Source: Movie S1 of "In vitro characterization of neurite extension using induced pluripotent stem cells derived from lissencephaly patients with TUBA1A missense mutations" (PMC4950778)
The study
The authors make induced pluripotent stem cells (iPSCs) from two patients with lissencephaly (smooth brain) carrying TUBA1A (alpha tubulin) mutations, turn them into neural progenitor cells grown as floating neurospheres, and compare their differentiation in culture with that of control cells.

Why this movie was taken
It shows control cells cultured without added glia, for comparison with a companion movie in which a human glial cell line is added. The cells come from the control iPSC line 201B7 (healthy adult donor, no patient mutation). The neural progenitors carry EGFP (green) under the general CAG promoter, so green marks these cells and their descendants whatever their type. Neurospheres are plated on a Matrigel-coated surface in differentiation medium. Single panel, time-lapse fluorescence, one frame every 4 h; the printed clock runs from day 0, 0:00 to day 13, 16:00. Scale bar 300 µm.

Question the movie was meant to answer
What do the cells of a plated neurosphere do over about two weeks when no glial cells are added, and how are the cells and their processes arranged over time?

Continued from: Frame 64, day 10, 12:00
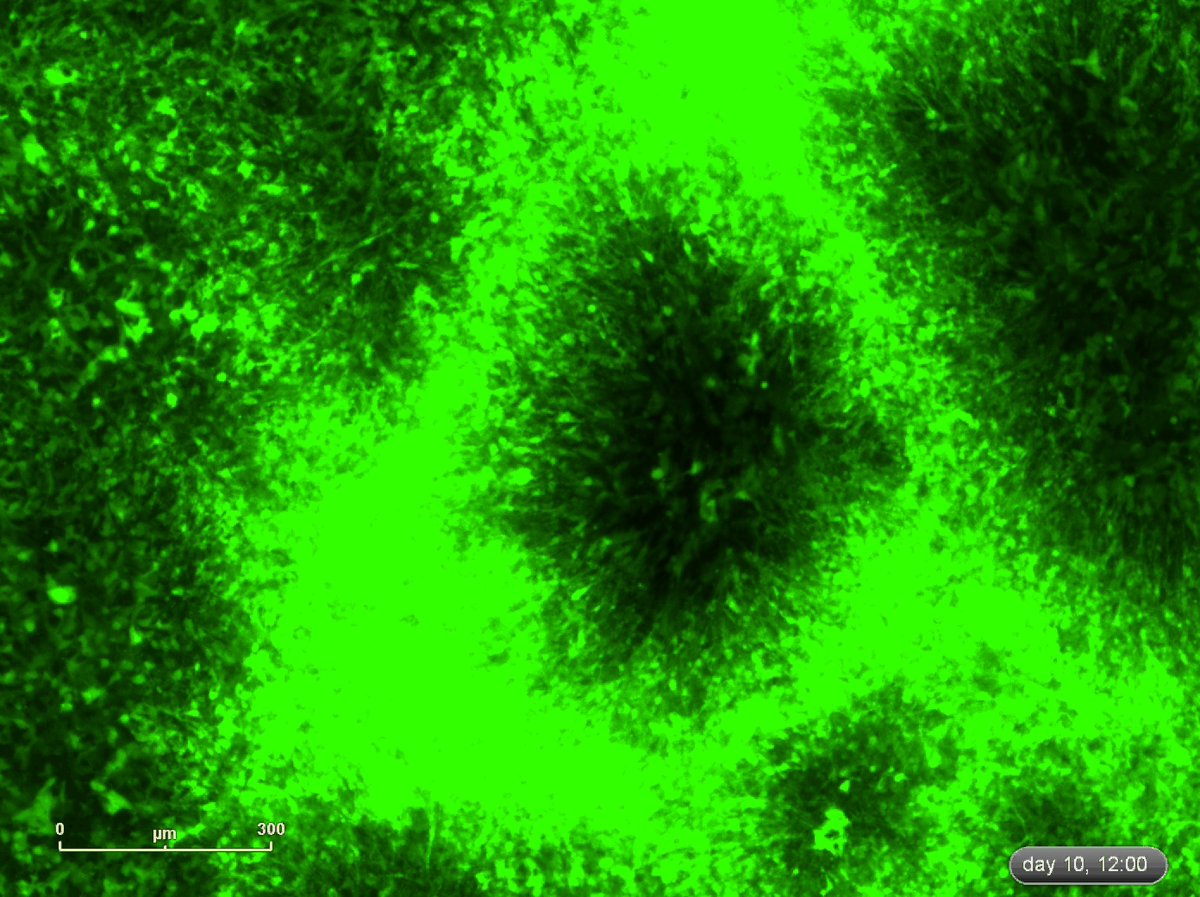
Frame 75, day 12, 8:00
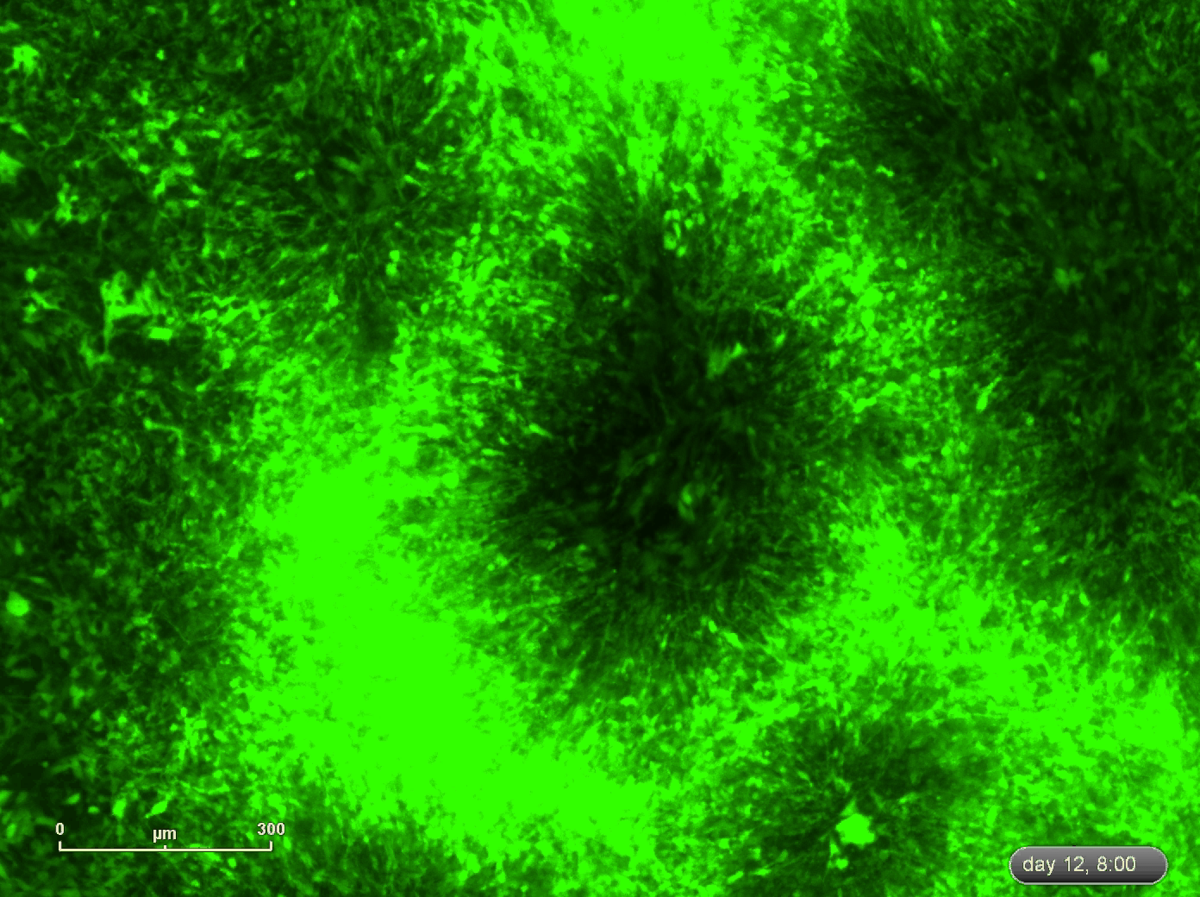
The colony is now thinning its ridges more than widening its basins, so cells are no longer simply piling up as they were at day 8. The central basin enlarges only slightly over 44 h, while the ridges on both its flanks gradually loosen from saturated tissue into separate cells and the large dense mass beside it shrinks. Meanwhile the floors of the two large basins brighten by roughly a quarter and the carpet as a whole holds steady, its upper part dimming slightly and its lower part brightening. A colony-wide fall in EGFP or bleaching would dim all of these, so it cannot explain the pattern alone. Cells or their processes are probably spreading from the ridges back over the thin areas. Saturation hides how much the ridges lose, so some cells may also be dying or leaving view.

Local remodelling continues: the basin around the compact cluster widens from roughly 250 to 350 µm, while the smaller thin patch beside it refills. The thin zone in the carpet also cuts into the loosened ridge. Fine strands and elongated cells now radiate around each basin, consistent with tension or migration along shared tracks. They may include neurites or glia-like processes, but still no long bundles link the clusters.

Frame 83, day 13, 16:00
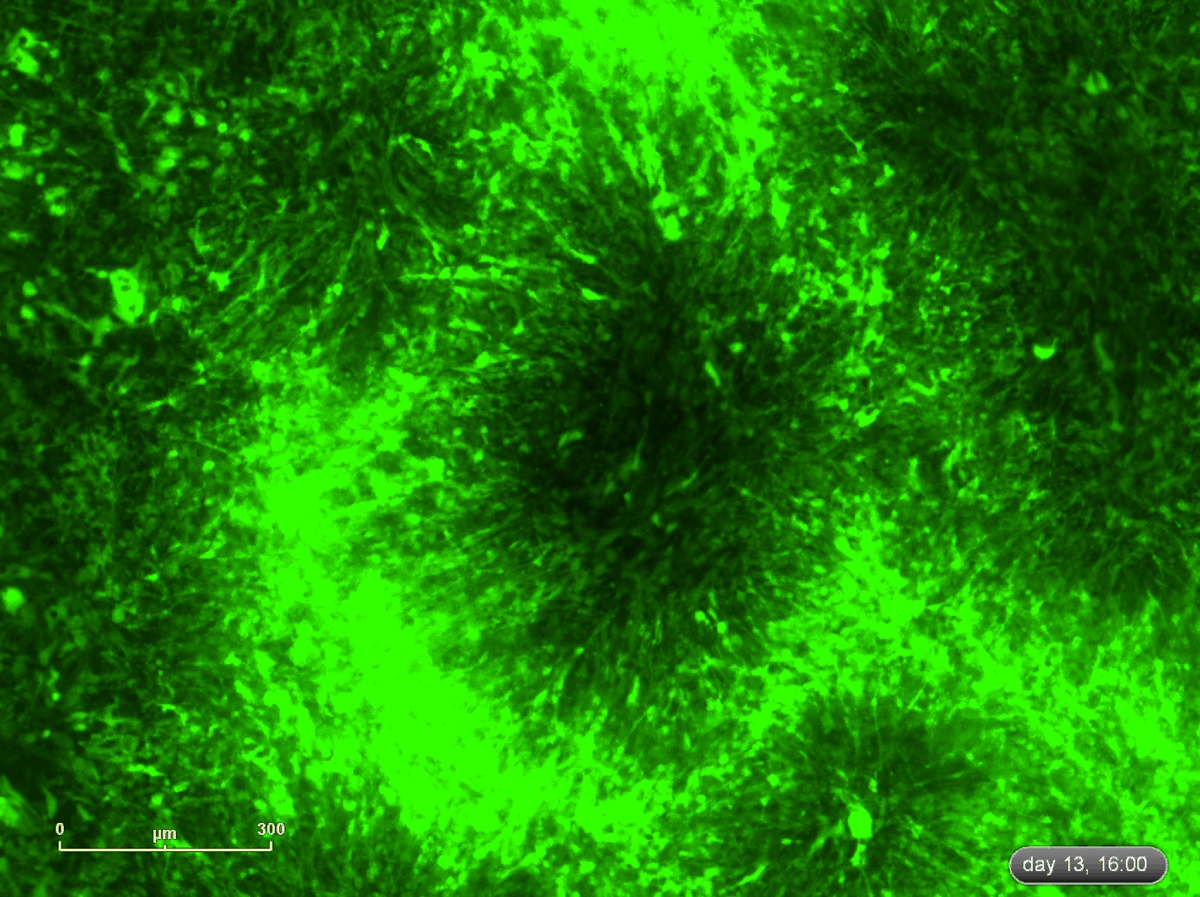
The thinning ridges are giving way to aligned strands, so the colony now shows more directional order where dense tissue once stood. The ridge section between the two largest dense masses loosens, and strands that already ringed the thin patch beside it extend into this ridge. By about day 13, 4:00 cells and processes there form a fan of roughly parallel strands, some about 100-200 µm long, converging on the patch. The large mass becomes patchy and the opposite ridge breaks into clumps, while the basins barely widen and their floors keep brightening. Cells or processes are therefore probably spreading out of the ridges over the thin areas, perhaps along shared tracks. Tension, adhesion between processes or glia-like guides could align them.

Straight strands also radiate more clearly around the compact cluster. Some may be neurites, though EGFP cannot exclude elongated progenitors or glia. Many carpet cells look rounded, and one branched cell or group has compacted, so stress or death may contribute to thinning. Without added glia, these control cells end as an uneven network of ridges and basins with local alignment, but no long bundles clearly link the clusters.

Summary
Control neural progenitors first spread from compact spheres as a cohesive sheet, then redistributed within it. On day 0, rim cells extended short protrusions; by 20:00 cell bodies had followed, and the front had advanced about 200-350 µm. The two spheres merged by about day 2 while their cores thinned. The front continued at roughly 9-12 µm per hour, probably by integrin-based migration with some proliferation, and covered the visible Matrigel by about day 5, 8:00.

The sheet then divided into thick ridges and thin basins. A first thin pocket formed in the notch between the spheres by day 4 and later refilled; others opened from day 5. The central basin expanded rapidly on day 8 and reached about 600 by 700 µm by day 10, 12:00, while cells and strands aligned radially around it. Adhesion and actomyosin tension probably drove this gathering. From about day 10.5, the ridges loosened and dimmed while the basin floors brightened and the carpet held nearly steady; by day 13, 16:00 part of one ridge had become a fan of aligned strands. Cells or processes probably spread back over the thin areas. Departure or death may add to the dimming, but weaker EGFP alone does not fit.

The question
The movie answers this partly. Without added glia, sphere cells emigrate, merge and form a carpet (day 0 to day 5, 20:00), then reorganise into ridges and basins (day 7, 16:00 to day 10, 12:00). Cell arrangement is therefore clear: broad sheet first, uneven network later. Process arrangement is less clear. Protrusions are short and radial on day 0; strands later radiate around basins (day 10, 12:00) and form a local fan (day 13, 16:00), but no long bundles clearly link clusters. EGFP cannot separate neurites from glia-like processes or elongated progenitors, and saturation hides dense areas.

The companion movie with glial cells (Movie S2) shows a sharp contrast. Its neurosphere tissue keeps a compact core and sends out thin separate neurites, several hundred µm long by day 3, 4:00 and reaching roughly 900 µm from the core by day 5, 20:00, without a labelled cell carpet. Added glia therefore go with long neurites in place of sheet spreading, though this compares one field per condition.

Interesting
First, basins open inside a continuous sheet, and some patches refill. This could be tension-driven dewetting balanced by migration. In a model of epithelial sheets, low substrate friction and alignment defects open holes that can grow or close, and cells then line up along the hole's edge [PMC13469578]. Here strands point radially instead, so the mechanism may differ. I am confident of the pattern, but only moderately of the mechanism. Blebbistatin, traction-force microscopy and graded laminin could test it; a death reporter would check for local loss.

Second, cells and strands align radially around basins, including a small one centred on a compact cluster by day 13, 16:00. The alignment is clear; tension, guidance by processes or attraction to the cluster are guesses. Laser cuts, cluster ablation and staining for TUBB3, nestin and GFAP could distinguish them.

Third, ridges thin after day 10 without matching basin growth, basin floors brighten, and part of one ridge becomes parallel strands. Maturing cells may lose cohesion and spread cells or processes along shared tracks. Uniform bleaching or CAG silencing is unlikely to explain this alone, but local death remains possible; my confidence in redistribution is moderate. Sparse nuclear labelling, N-cadherin imaging, a caspase reporter and a second constitutive reporter would help.

